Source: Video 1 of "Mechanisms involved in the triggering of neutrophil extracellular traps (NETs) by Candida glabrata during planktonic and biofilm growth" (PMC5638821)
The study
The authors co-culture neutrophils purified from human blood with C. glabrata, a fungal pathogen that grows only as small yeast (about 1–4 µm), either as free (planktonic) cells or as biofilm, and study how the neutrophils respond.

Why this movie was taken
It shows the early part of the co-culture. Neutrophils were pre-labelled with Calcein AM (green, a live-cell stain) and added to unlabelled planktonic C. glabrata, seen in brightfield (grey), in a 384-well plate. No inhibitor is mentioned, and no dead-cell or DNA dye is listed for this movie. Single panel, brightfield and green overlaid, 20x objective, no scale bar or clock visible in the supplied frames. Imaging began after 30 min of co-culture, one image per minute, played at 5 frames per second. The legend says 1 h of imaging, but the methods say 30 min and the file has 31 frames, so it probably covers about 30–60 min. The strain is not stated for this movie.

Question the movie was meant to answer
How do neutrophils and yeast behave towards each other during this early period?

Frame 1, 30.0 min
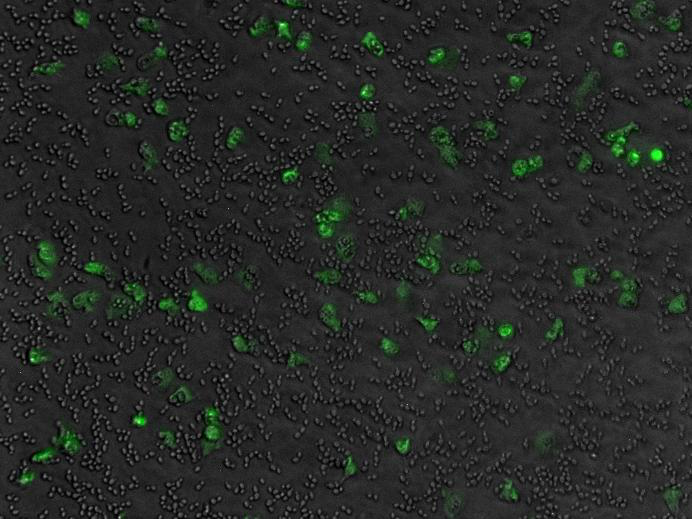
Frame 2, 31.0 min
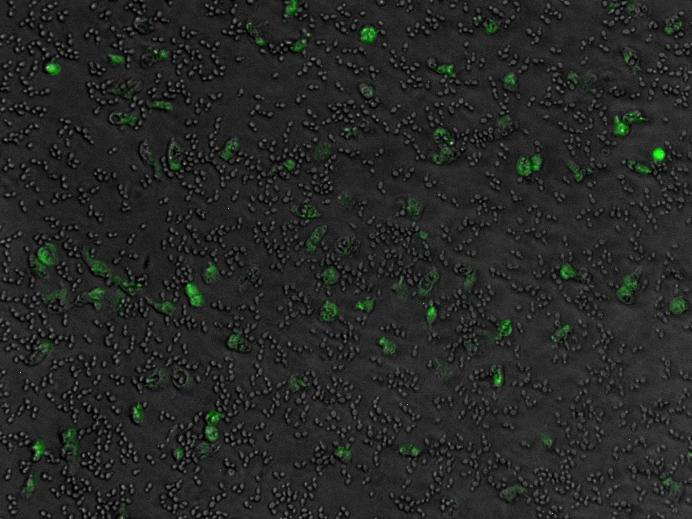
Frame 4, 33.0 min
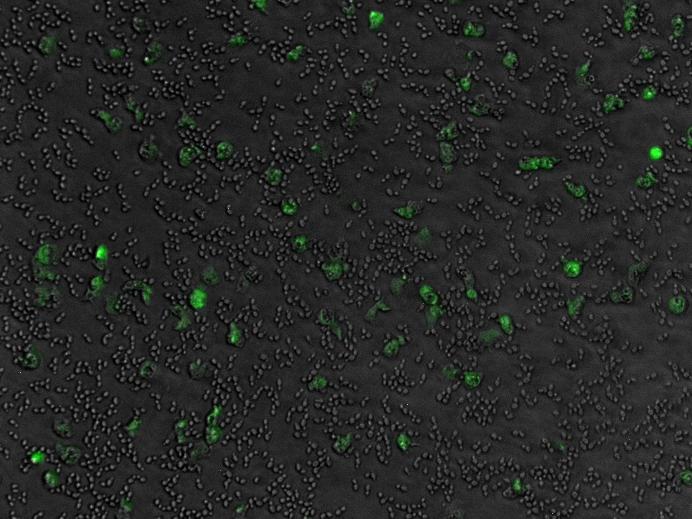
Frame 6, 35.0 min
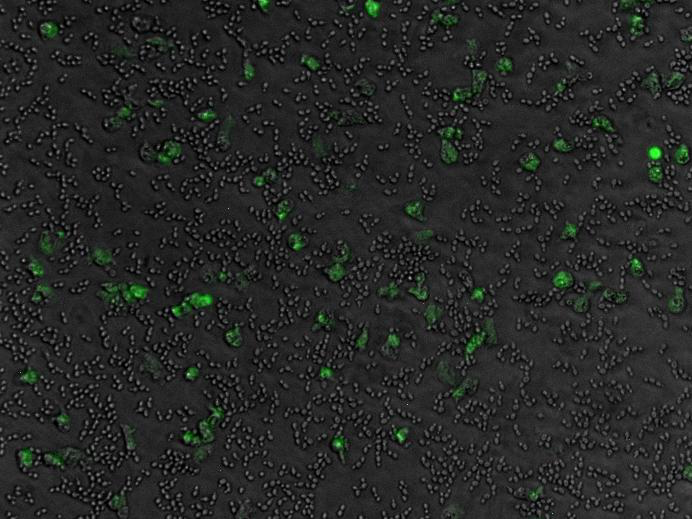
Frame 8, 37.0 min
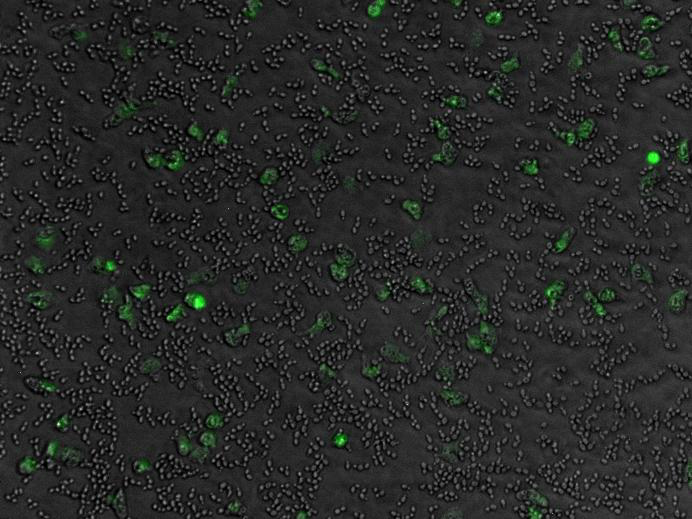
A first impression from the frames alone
Some neutrophil sites stay occupied for nearly the whole movie although contacts elsewhere last a minute. Seen: two neutrophils lie one above the other at nearly the same place beside yeast in most frames from 32 to 60 min, and the lower-left site holds neutrophils in essentially every frame while its members rearrange. My notes stressed brief to several-minute contacts and missed this. Inference: there may be fixed feeding sites where cells park or are replaced, held by a large yeast load, adhesive yeast, a dying neutrophil or a local attractant. This would be a small, stable focus that never recruits enough cells to become a swarm. Identities across one-minute gaps are uncertain, so parked cells and successive visitors are not separated.

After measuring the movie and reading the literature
Some neutrophils simply stay put among yeast
A few spots in this movie do hold white blood cells for nearly the whole half hour, which slow or parked cells are mostly enough to explain; no link to extra yeast was found, but the tests were too weak to rule out a mild attraction at single spots.

The reader noticed that some places in this field of human neutrophils and Candida glabrata stay occupied from 30 to 60 min. That is real. The camera is steady. A stacked pair near (443,144) looks like the same two cells throughout, and a group near (205,425) is never empty, with residents and visitors mixed. At least two cells lie within 30 px in 97% and 90% of the 31 frames.

The proposed cause, fixed feeding sites or attractors, is not supported, but neither is it excluded. The decisive experiments are missing: faster imaging, a death dye at this stage, a signalling blocker and a replicate movie. My site tests also have low power, catching between none and 75% of artificial attractors depending on the statistic.

The simpler account is that some neutrophils barely move. Of 64 cells followed for at least 20 frames, 24 stayed within about half a cell diameter. When every track is moved elsewhere with its own motion intact, the area of long-lived paired places is matched: 0.0058 against 0.0088, or 0.0053 against 0.0036 when overlaps are forbidden (p=0.25). Roaming cells were not commoner around the 24 parked cells (0.297 against 0.463, undercounted because touching cells merge), and free yeast were no denser there than around roaming cells (1.04 against 1.05). Swallowed yeast could not be counted. In the later movie, live cells did not clearly gather at eight dead-cell blobs (1.24 against 1.20 within 30 px).

Several results point the other way. There are 7 separate paired sites against 3.4 expected (p=0.05), and more never-empty area than expected (p=0.01). The lower-left group and two other places rank in the top 2-3% for non-parked cells, although they were chosen for looking busy; the stacked pair is ordinary. The never-empty excess also appears in Videos 2 and 4 and vanishes for long tracks, which suggests broken tracks, though that filter also removes visitors. At (572,68) about three cells assemble by a ring-like object, a single case.

The paper uses the movie only to show engulfment; the text passages, Figs 1, 2, 4 and 5 and the supplement contain no residence analysis. Neutrophil tracks with C. albicans at one-minute intervals (PMC3809565) and swarming on yeast clusters but not scattered yeast (PMC7184738) are the nearest known results. What remains is a modest count of parked cells in one movie; why they park is untested.

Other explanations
1. Weak local attractor or aborted micro-swarm at a few sites (about 12%). For: 7 v 3.4 sites, busy A, C, F, and a cluster of about three cells assembling from frame 11 beside an unlabelled ring-like object at (572,68). Against: no excess of roaming cells at 24 parked cells; ordinary B; no excess in area statistics; no inhibitor test. 2. Large or adhesive yeast load (about 6%). Against: free yeast around 24 parked cells 1.04 of field mean, roaming 1.05 (p=0.40), random places 0.97 (p=0.09); at six sites 0.58-0.82, lowered by masking or uptake by neutrophils. Ingested load and adhesion untested. 3. Dying neutrophil (about 4%). No DNA dye in this movie. In Video 2, live cells near 8 PI-positive blobs: 1.24 v 1.20 within 30 px and 2.58 v 2.58 within 45 px, though 0.72 v 0.53 within 20 px (below random 95% of 1.39); later stage, some blobs out of focus. 4. Linking or merging error (about 3% as sole cause): blurs identity at A; does not create the occupancy seen in crops.

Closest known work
PMC3809565 (opened in passages): human neutrophils with C. albicans tracked at 1-min intervals, mean track velocity 0.13 +/- 0.07 um/s, with individual tracks; same cell type and sampling; differs in species, mixed macrophage culture, and no fixed-site analysis in the passages read. PMC5021349 (opened in passages): same group and staining, 60 s imaging; neutrophils adhere, migrate and stall on C. albicans biofilm, engulf planktonic cells; no site residence seen. PMC7184738 (opened in passages): swarms on clusters of 20-100+ C. albicans, none on 0-20 scattered yeast, and swarms on C. glabrata clusters; differs in patterned clusters. PMC5893870 (opened in passages): modelled migration with C. glabrata in blood. What is left as new: only the count of 24 of 64 near-stationary cells and the occupancy comparison for free C. glabrata, in one movie.

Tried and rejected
Drift and repeated frames: none. First occupancy script returned nothing, rerun as a check. Same-pair co-residence count (0 v 0.78) discarded because broken tracks miss the pair at B that is visible by eye. Spiking three attractors: busiest-site value detected (2.45 v 1.97) but the mean not (p=0.42). Deficit of roaming cells near parked ones not read as repulsion, since touching cells merge. A search for papers on stationary and migrating neutrophil subsets found nothing closer.

